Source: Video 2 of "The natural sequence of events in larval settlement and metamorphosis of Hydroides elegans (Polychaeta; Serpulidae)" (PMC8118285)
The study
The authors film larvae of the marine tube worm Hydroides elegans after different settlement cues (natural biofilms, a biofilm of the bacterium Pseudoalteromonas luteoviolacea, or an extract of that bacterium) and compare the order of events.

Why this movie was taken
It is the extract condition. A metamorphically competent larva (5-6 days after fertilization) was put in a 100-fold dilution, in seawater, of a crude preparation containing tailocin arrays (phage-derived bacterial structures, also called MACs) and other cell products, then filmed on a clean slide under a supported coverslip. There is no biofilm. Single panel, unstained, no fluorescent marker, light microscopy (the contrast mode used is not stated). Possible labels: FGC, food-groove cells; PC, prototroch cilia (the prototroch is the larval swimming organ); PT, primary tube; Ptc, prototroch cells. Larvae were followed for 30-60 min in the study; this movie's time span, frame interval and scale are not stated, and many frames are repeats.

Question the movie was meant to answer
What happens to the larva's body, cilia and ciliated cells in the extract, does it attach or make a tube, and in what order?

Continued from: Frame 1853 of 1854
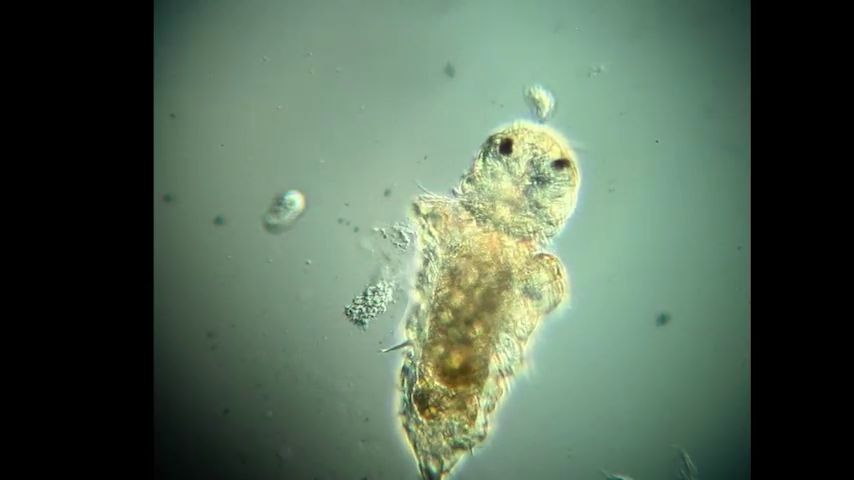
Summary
A competent Hydroides larva already holds a juvenile worm inside larval swimming and feeding organs. On a biofilm, it attaches, secretes a primary tube and then discards those ciliated cells [PMC11271524]. Here the larval organs come apart without visible attachment. At a stated 8 minutes, titled as mucus and cilia shedding, the prototroch cilia stay rooted in a tuft with no clear swimming stroke, while fragments trail from it and a granular streak, probably mucus with cilia, gathers along the concave side. At 9 minutes, food-groove cells protrude as a tethered, ciliated clump. At 10 minutes, prototroch cells hang from a stalk while prototroch cilia lie separately beside the tail, yet the other side keeps its tuft. By 16 minutes only small tufts and sparse cilia are evident at the head–trunk junction, and the authors label a primary tube. Throughout, the larva bends, straightens and rolls, in one scene shortening by about a sixth, and later moves its collar and chaetae, so its muscles keep working. Weakened adhesion probably releases the ciliated cells. Tailocin arrays are known to open pores in larval cilia and activate p38 MAPK there [PMC11796346], so regulated shedding and direct damage both remain possible.

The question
The movie answers partly. Loss of cilia and ciliated cells is well supported: prototroch cilia fray by frame 441, food-groove cells are labelled by frame 857, and prototroch cells and cilia by frame 1385, though the moment of full release is never seen. Frames 1545–1853 show a largely dismantled swimming band. The tube rests on the title card (frame 1401) and the label (frame 1749), as I cannot trace its edge. Attachment is not evident in any scene, but was not tested directly. The apparent order is mucus and cilia at 8 minutes, cells at 9–10, then a tube by 16. In the same study's biofilm movie, the stated times are attachment at 13–14 minutes, tube at 15.5, prototroch cilia lost at 20–25 and food-groove cells at 36. The tube comes at much the same time, while ciliated-cell loss is moved forward past it. These are scene times, not onsets, and the animals may differ, so the order within this movie is provisional.

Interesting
1. Prototroch cilia and cell bodies end up apart (frame 1385). Cells may drop their cilia before losing adhesion, or cilia may break off afterwards. Confidence: moderate for separation, low for order. Test: continuous high-speed filming, then staining cilia and junctions at one-minute intervals.

2. The prototroch fails unevenly: one side forms a stalked mass while the other keeps a splayed tuft (frames 1181–1397). The biofilm movie is also titled as losing cilia from one side first, so one-sided loss need not be an effect of the extract. Confidence: moderate, from one scene. Test: film many larvae from several angles in both conditions.

3. Muscles, collar and chaetae still work after most visible long cilia are gone (frames 1749–1853), so the loss is selective. It need not be metamorphic: in the study's other movies the extract also strips ciliated cells from trochophores too young to metamorphose and from nudibranch larvae, which points toward a direct attack on ciliated cells. Confidence: high for movement, low for mechanism. Test: cell-viability dyes, transcription and signalling inhibitors, and extracts from bacteria lacking tailocins, to separate regulated shedding from damage and tailocins from other products.

